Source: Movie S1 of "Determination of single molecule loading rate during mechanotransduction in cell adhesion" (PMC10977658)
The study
The authors build DNA-based overstretching tension sensors (OTS) to measure the force that living cells apply through single surface receptors. A double-stranded DNA carrying an integrin ligand (cRGDfK) is fixed to coated glass. Its Cy3 dye is dark until enough force strips off the quencher strand. It then stays bright, so the signal is cumulative.

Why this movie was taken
To follow force transmission over time in a human foreskin fibroblast (BJ-5ta) spreading on a dense surface of the dp30 sensor (threshold about 30 pN at 37 °C). No drug treatment is mentioned. Left panel: RICM (reflection interference contrast) of the ventral cell surface; darker means membrane closer to the glass. Middle: raw OTS signal in magenta, increase in OTS signal in green. Right: calibrated density of force events, colour scale 1 (blue) to 20 (red) per µm². One frame every 5 min, clock printed from 10 to 135 min. Scale bar 10 µm.

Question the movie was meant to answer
Where and when under a spreading fibroblast do force events above the sensor threshold occur, and how does their pattern relate to cell shape and contact with the glass?

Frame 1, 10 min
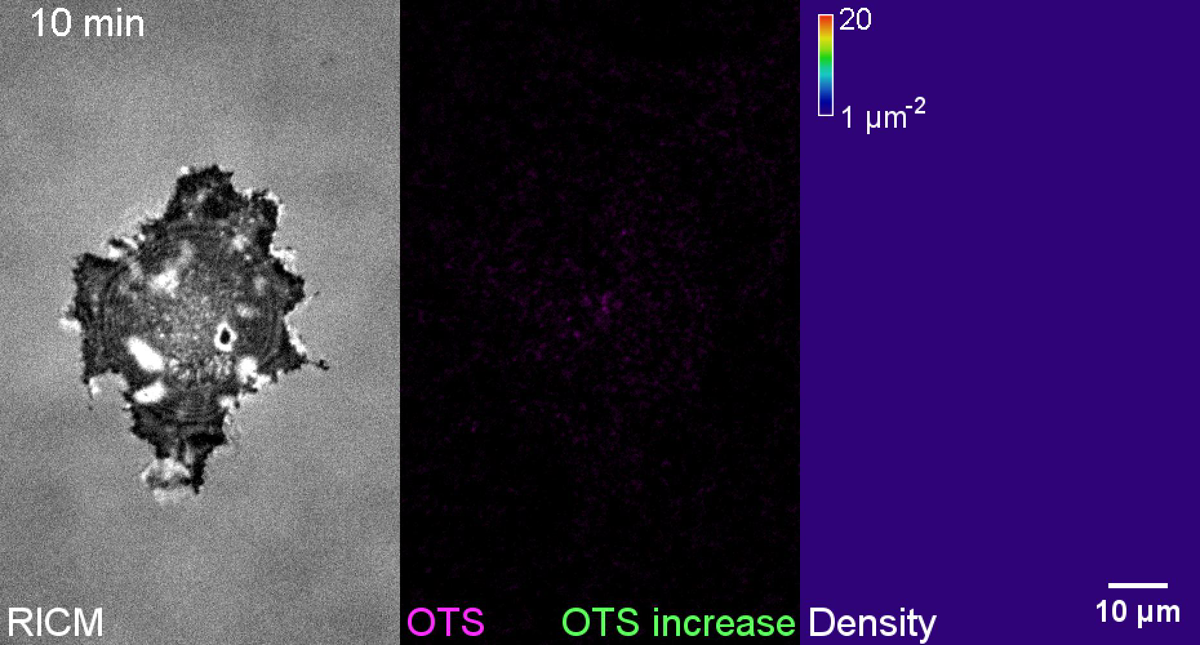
A fibroblast grips its substrate through integrins, here binding cRGDfK ligands on DNA tethers. Outside, the integrin holds the ligand; inside, talin and vinculin link it to actin. Actin polymerisation pushes the membrane outward, while retrograde flow and myosin II pull on the engaged integrins. In other cells, small nascent adhesions form beneath the advancing edge, and some mature into focal adhesions when contractility builds (PMC2535565). A dp30 sensor lights only if one receptor's pull exceeds about 30 pN, and it then stays lit, so the OTS signal records past force events, while its increase shows where new ones occur.

At 10 min the cell has already attached and begun to spread, to about 40 by 55 µm, but has left no clear cumulative record of strong pulling. The raw OTS signal is only a faint, centre-weighted haze beneath the cell, perhaps autofluorescence or incomplete quenching, and it outlines neither the edge nor the lobes. The flat density map adds nothing, because the first frame has no earlier one to compare with. The ventral membrane lies closest to the glass in dark, ragged peripheral lobes with short spikes, probably lamellipodia with filopodia or retraction fibres; beneath the cell body contact is looser and patchier. Close contact is therefore in place before any clear record of force above threshold; weaker integrin forces may already be at work, but this sensor cannot report them.

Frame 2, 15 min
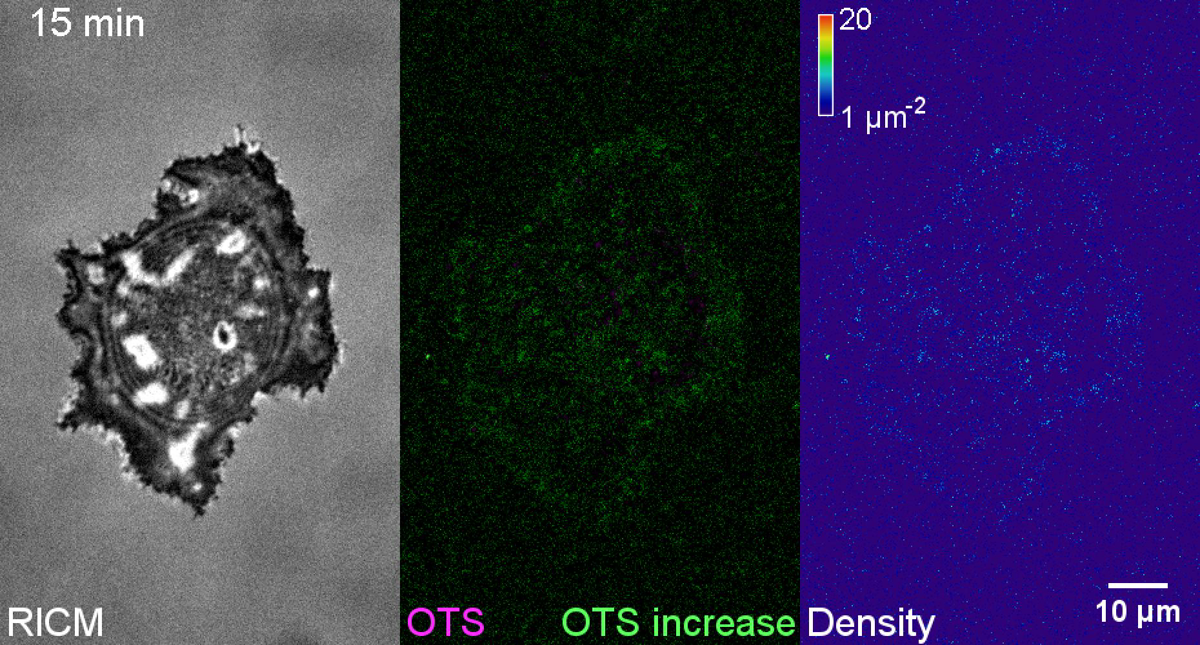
The fibroblast is spreading quickly, but the sensor still gives no convincing sign of strong integrin pulling. Its close-contact lobes have broadened and partly filled the gaps between them, enlarging the footprint to about 49 by 66 µm and its area by a third, from about 1400 to 1900 µm²; the fastest edges advanced roughly 1 µm/min, consistent with actin polymerisation driving lamellipodia. Bright patches around the cell body mark membrane still held off the glass.

The OTS increase faintly traces the cell's footprint, slightly stronger along the rim and also present beneath the body, and several times denser than the scatter on bare glass. Yet the raw OTS signal, which should retain every opened sensor, hardly rises along the edge over the same interval. The imprint may therefore be partly cell autofluorescence or a change in background rather than sensors being opened. It forms no streaks or plaques, so if some of it is real, young, dispersed adhesions are probably loading individual integrins before bundled actin concentrates force.

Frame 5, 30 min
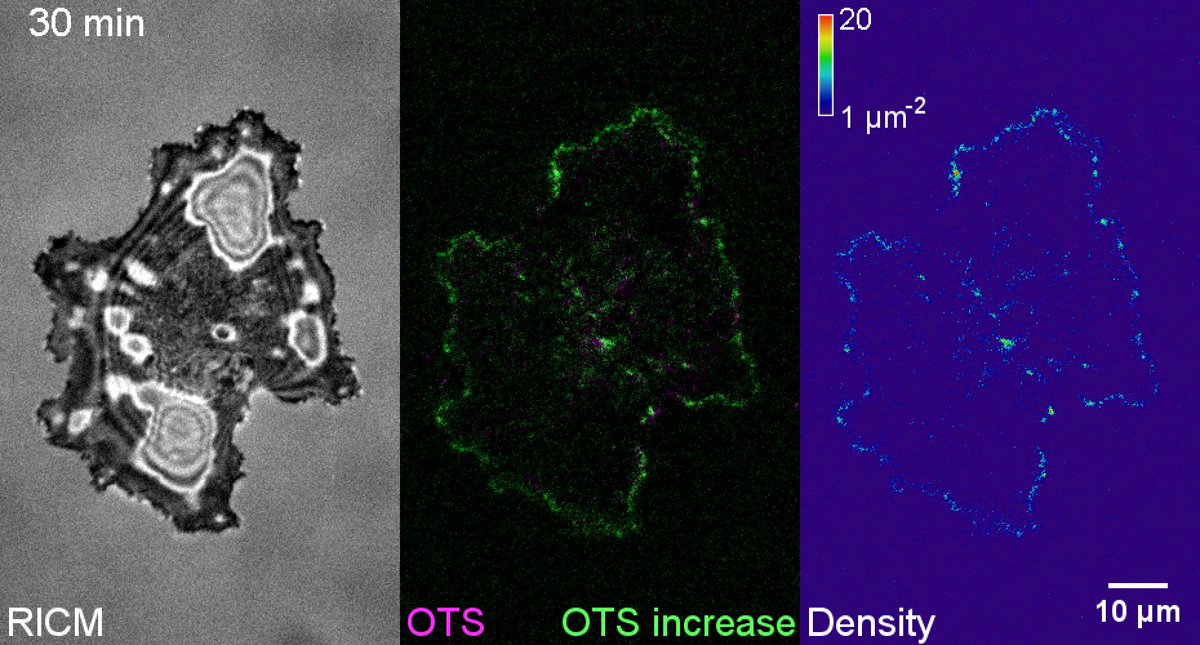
The fibroblast now concentrates its strong integrin pulling at its periphery. Few events stand out at 20 min, partly because that whole frame is dimmer, but by 25 min they outline the cell, and at 30 min the rim is brighter, with local clusters beside the upper lobe and in the concave notch. About three quarters of the new events now fall within 3 µm of the edge, a third of the footprint. The edge meanwhile slows to 0.1-0.3 µm/min, reaching about 55 by 72 µm. Probably talin and vinculin are coupling retrograde actin flow more firmly to young edge adhesions; myosin II may add load along the concave borders, where RICM shows lines that could be actin bundles.

Behind this rim, the ventral membrane peels upward: small gaps enlarge and merge into domes whose nested fringes imply several hundred nanometres of height, and these show almost no new OTS signal. Yet much closely apposed membrane is quiet too, so contact alone is insufficient. Central puncta may be real pulling or moving autofluorescent organelles.

The density map follows the OTS increase, so it shows new rather than cumulative events. The faint 15 min speckle left no lasting raw signal, whereas the 25 min events are still recorded at 30 min, so the 25 min outline is the first secure sign of pulling above 30 pN.

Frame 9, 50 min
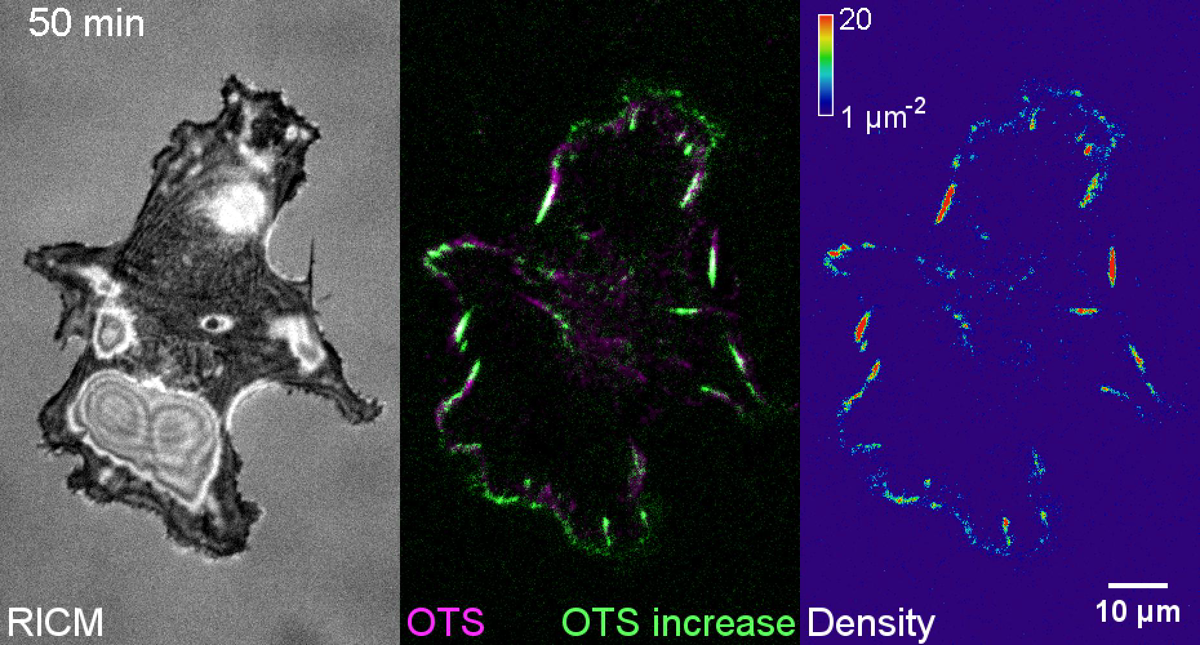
The fibroblast is shifting from spreading to contracting, gathering its strong integrin pulling into discrete adhesions. Its footprint stays near 2400 µm² while new events roughly double. The first streak appears by 35 min on a flank of the upper lobe; others follow, and by 50 min several 5-8 µm long reach 20 events per µm², the top of the scale. Their elongated form suggests focal adhesions maturing as myosin II loads bundled actin through talin and vinculin. RICM lines ending near the upper-lobe flank are probably stress fibres, though no actin label confirms this.

The outline becomes stellate. On the side away from the left lobe, the edge retracts into an arc, with streaks at both ends, one beneath a thin spike, as expected if anchored adhesions resist contractile cortex. The upper lobe still advances about 0.25 µm/min, its tip bearing sparser, weaker events, probably from younger adhesions.

The upper dome sinks toward the glass between 40 and 45 min without new force appearing there, while the lower dome widens: closeness alone still does not produce strong pulling. Centrally, older OTS signal persists and sparse new events continue, but their share of the total falls from about a fifth to a twentieth.

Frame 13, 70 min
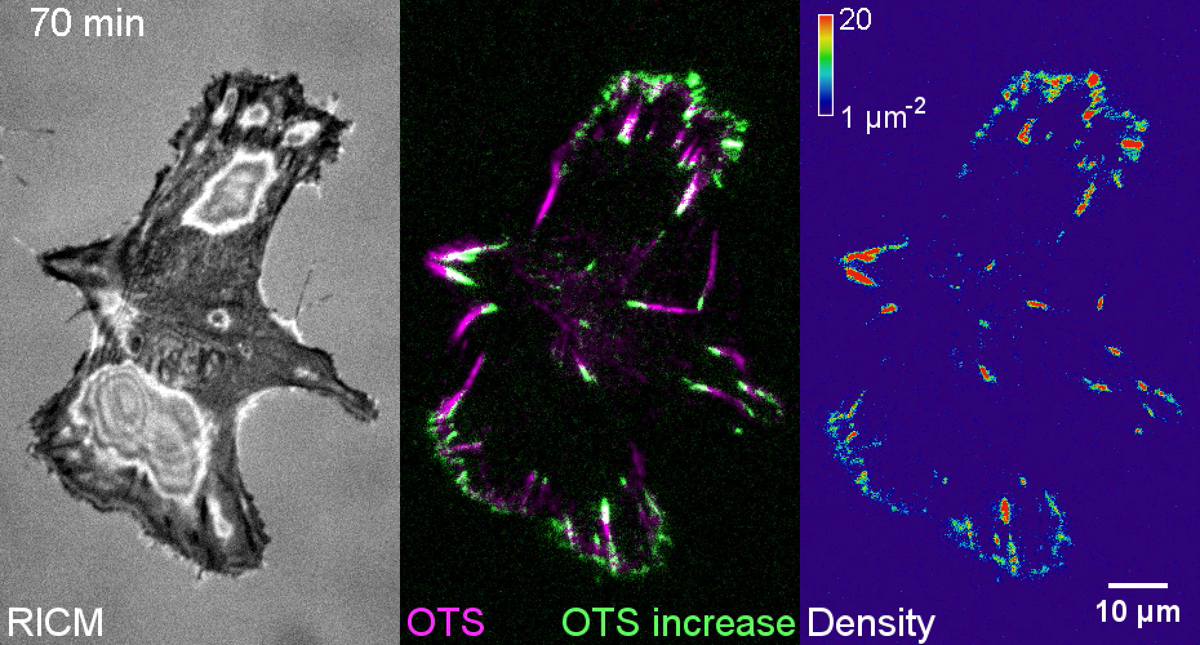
The fibroblast is pulling its flank adhesions inward while building new ones at the two opposing lobes. New events nearly double again while the footprint grows by only about 4%, so pulling rises without much further spreading. On the right flank, a streak's active end travels about 8 µm toward the cell centre in 20 min, leaving opened sensors behind; the left prong and flank show the same order. Myosin II probably drags adhesions that lose their outer bonds and form new ones inward. Used-up sensors could also silence an outer end, but the membrane has withdrawn from some tracks, leaving thin fibres, so real sliding and retraction contribute. The long upper-left streak's active end also moves inward, by a few µm up to 60 min, then goes quiet by 65 min with the cell still above it.

At the lobes, short, mostly edge-perpendicular streaks multiply and strengthen. The upper lobe's right shoulder advances about 4-5 µm, so protrusion probably keeps supplying fresh adhesions and unopened sensors.

The upper dome's sinking was temporary: it reopens by 55 min and stays force-poor. A few discrete streaks now load beneath the cell body, so strong pulling is not exclusively peripheral.

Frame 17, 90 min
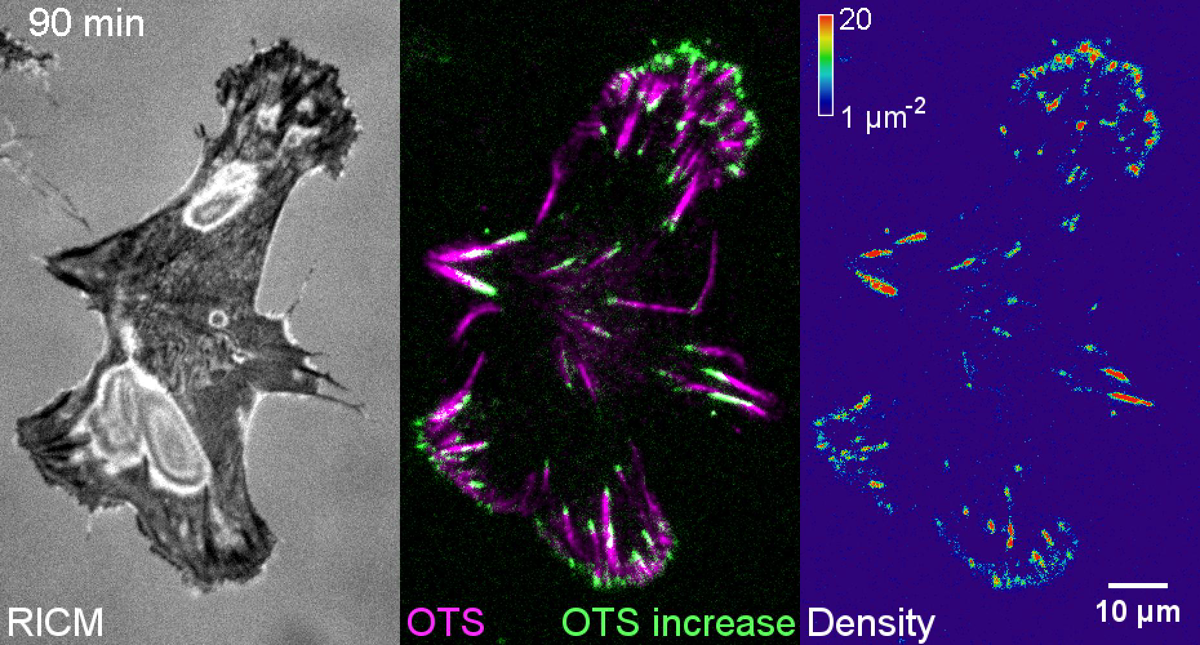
The fibroblast is becoming more polarised, extending its opposing lobes while the flanks between them contract. The upper lobe advances about 5 µm, and its rim keeps opening fresh sensors ahead of the streaks already left behind, as expected if actin protrusion continually seeds adhesions that then come under load. The lower front separates into two lobes as the edge between them retracts.

The upper-left flank withdraws quickly, mostly by 80 min, into a smooth arc. It exposes the track of the long streak: that adhesion had gone quiet 10-15 min before the membrane left, so weakening or detachment probably preceded retraction, although used-up sensors remain possible. The left prong stays anchored, its tip receding only about 1.5 µm while its active ends creep inward about 3 µm. The right arm loads two streaks strongly as its tip recedes into thin fibres, fitting myosin-driven tension on a few adhesions.

Beneath the body, more short streaks accumulate, roughly radial but weakly active. By 90 min the upper dome has shrunk, with little strong pulling on the regained contact. From about 85 min a second cell enters beyond the left prong, with thin fibres in the space between; the two cells do not visibly touch.

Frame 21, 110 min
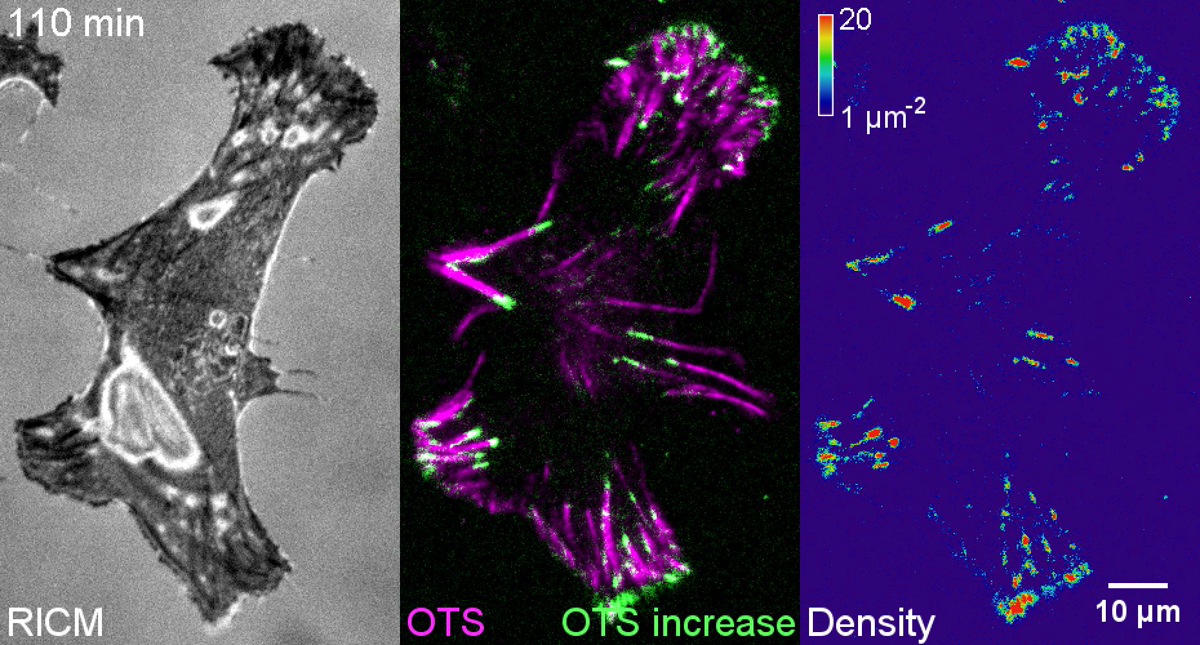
The fibroblast is elongating along the axis of its opposing lobes, with strong new pulling following whichever front advances. The upper lobe's tip and right shoulder move about 3 µm forward by 105 min, with dense events near the front, then largely stall as events weaken. The lower front jumps about 4 µm between 100 and 105 min, along the line of a thin process already visible at 100 min; a force cluster lights at its new point and becomes an intense band by 110 min. New integrin adhesions can therefore exceed 30 pN within about one frame, probably as actin flow engages talin. Unopened sensors under new membrane also raise the count.

The right arm retracts about 9 µm while still pulling strongly, and its active streak ends travel roughly 8-10 µm inward, now reaching beneath the body. This supports myosin-driven adhesion sliding. The left prong's active ends creep 4-5 µm inward, yet its tip stays put, so some outer attachment must persist even with few new events there.

Central streaks mostly quieten. The lower domes merge and the upper one shrinks, still without strong pulling beneath the lifted membrane itself. Where the upper dome has settled beside the upper lobe, however, short streaks now pull, so regained contact can become load-bearing.

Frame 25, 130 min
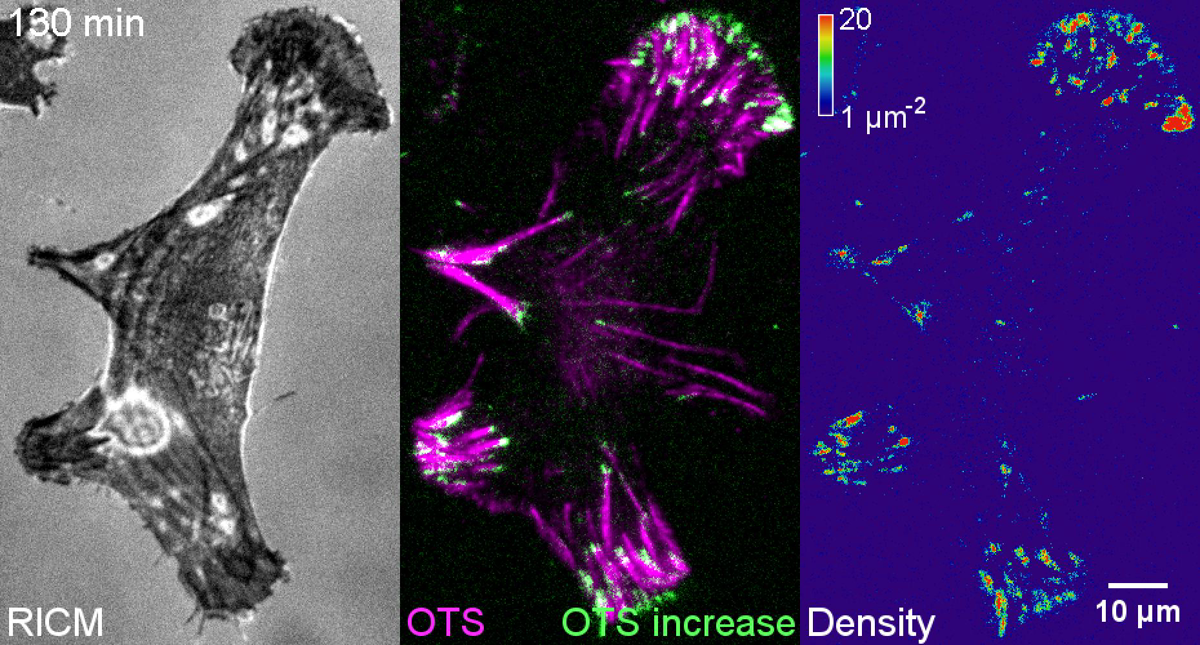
The fibroblast is giving up its right arm while strong pulling moves among the opposing lobes and left prong. The arm's inward-moving adhesions fade between 110 and 120 min, before the stump collapses into a smooth concave flank by 125 min. As at the upper-left flank, loss of new force precedes final release, consistent with adhesion disassembly, though used-up sensors could contribute. A thin fibre remains outside, joined to the cell by a faint strand, and new events reappear on it by 130 min.

The upper lobe resumes spreading, becoming a fan as its tip and right shoulder advance 2-3 µm. Dotted events line its rim; an isolated streak lights at the shoulder's narrow point at 115 min, and a cluster there reaches 20 per µm² by 130 min, probably as actin flow and myosin load fresh adhesions. The lower front's compact band loses intensity by 115 min, though its total falls only about a tenth, and an intense spot returns at its outer left corner by 130 min.

The left prong extends outward about 3 µm. At 115 min strong events lie on a thin process 2-7 µm beyond its tip; the active spot then slides inward and the prong broadens onto it by 125 min, before pulling there weakens. In other fibroblasts, filopodial adhesions elongate when a lamellipodium overruns them (PMC4167701). Arced RICM lines, probably stress fibres, sharpen behind the prong. The lower dome shrinks mainly by 120 min, with little strong pulling on most of the regained contact.

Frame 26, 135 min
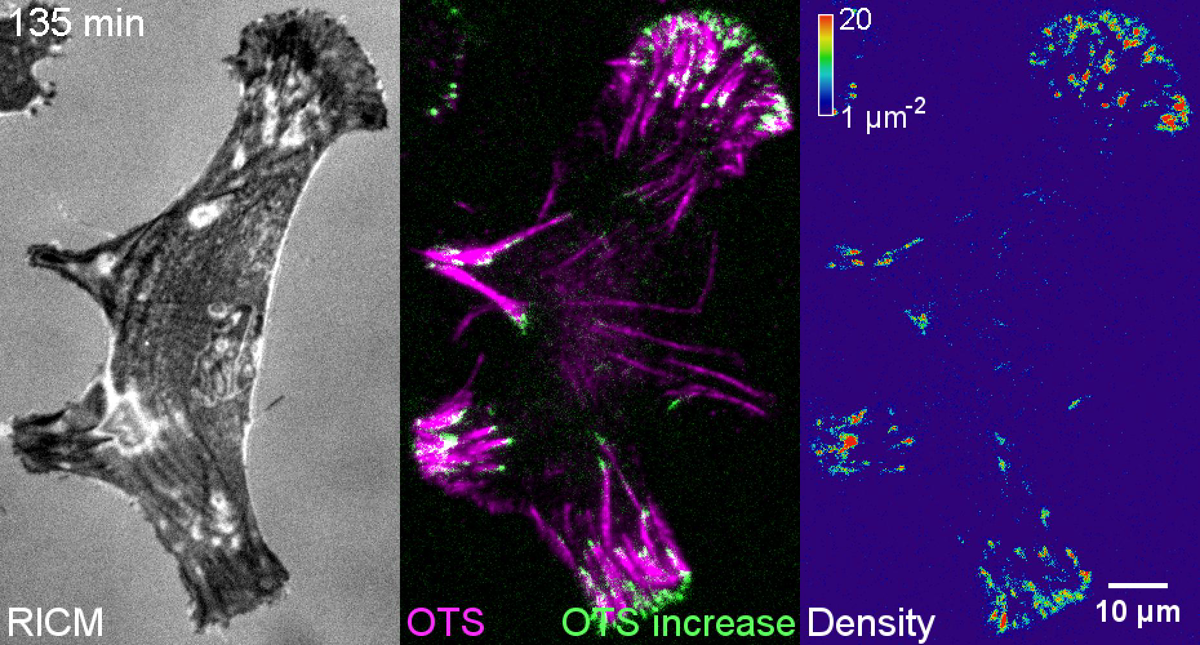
The fibroblast now holds its shape, while strong integrin pulling keeps moving among adhesions at its ends. The upper fan barely advances, yet its rim is still dotted with new events, and the shoulder cluster breaks into smaller hot spots. At the lower front, activity spreads along the lower-right rim as that corner fills in by about 1 µm, consistent with fresh adhesions under slow actin protrusion. The left prong stays anchored, with small hot spots continuing near its tip.

The fibre left by the right arm shifts about 2 µm toward the cell, and stronger new events follow it along a fresh track. Probably the fibre, under tension from the cell, still drags its integrins inward and loads them past 30 pN without any broad membrane above them.

The patch of wrinkled ventral membrane that has lain beneath the body since early spreading now sits against the concave right flank and looks sharply folded; its cause is unclear. The lower dome shrinks and turns angular. Neither place pulls strongly, so force still follows anchored, mostly peripheral adhesions rather than contact alone.

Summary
A fibroblast grips cRGDfK through integrins, which talin and vinculin are known to couple to actin flow and myosin II; the sensor records single-receptor pulls above about 30 pN. At 10 min the cell is already spread and in close contact, but the raw signal shows no edge or streak pattern, and the faint 15 min imprint leaves no lasting record. Secure force events outline the edge from 25-30 min as spreading slows. The footprint then stays nearly constant, about 2400-2600 µm², while new events rise roughly fourfold by 70 min, then stay high without a steady trend. From 35 to 50 min events gather into streaks, probably maturing focal adhesions, while the outline becomes stellate. From 50 to 90 min the flanks contract and active streak ends move inward, leaving opened sensors behind, while the upper and lower lobes keep seeding fresh events. The upper-left flank withdraws mostly by 80 min; the right arm shortens under strong pulling, then collapses by 125 min. Late advances of the lower front and left prong follow thin processes, and on the prong strong events appear on the process first. By 135 min the cell is elongated, pulling mainly at its upper fan, lower front, lower-left lobe and left prong, while its centre stays comparatively quiet.

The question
Mostly yes for where and when; only partly for contact. Strong pulling first traces the slowing rim (25-30 min), with about three quarters of events within 3 µm of the edge, then concentrates in streaks at lobes, prongs and the ends of concave edges (50-70 min), and later favours protruding fronts and anchored corners (110-135 min). Close contact seems necessary but is not sufficient: the large lifted domes show almost no new signal, yet much dark RICM membrane is quiet at 30 min and later. The movie cannot show forces below 30 pN, or pulling on sensors already opened, so quiet areas are not necessarily unloaded. Old tracks also fade, the exposed upper-left one by about 60% in 70 min, perhaps through bleaching. Five-minute sampling hides faster events, actin and adhesion proteins are unlabelled, and this is essentially one cell, with a second only entering the edge of the field from 85 min.

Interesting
1. Active streak ends travel inward, about 8 µm on the right flank from 50 to 70 min. Adhesions probably slide under myosin by renewing bonds at their inner ends. The movement is clear; the mechanism is moderately likely, because spent sensors bias detection inward. Test: image paxillin and actin with a reversible sensor, then inhibit myosin.

2. New events fade 10-15 min before the upper-left flank withdraws, and before the right arm's final collapse, although that arm first shortened about 9 µm while pulling strongly. Adhesions may slide under load, then unload or disassemble before release. Confidence is moderate to low, given sensor depletion. Test: the same reversible sensor with paxillin, and perturb microtubules, which can trigger adhesion sliding and disassembly in other cells (PMC11217342).

3. Membrane that settles back from domes does not start pulling at once. Much of the lower dome's regained contact stays quiet at 120-135 min, but streaks colonise regained contact beside the upper lobe (95-120 min) and lower-left lobe (by 115 min). Unopened sensors are probably plentiful there, so pulling may depend on adhesions and actin bundles reaching the site. The observation is fairly secure, the cause a guess. Test: a lower-threshold sensor, active-integrin and actin imaging, and manganese to activate integrins.

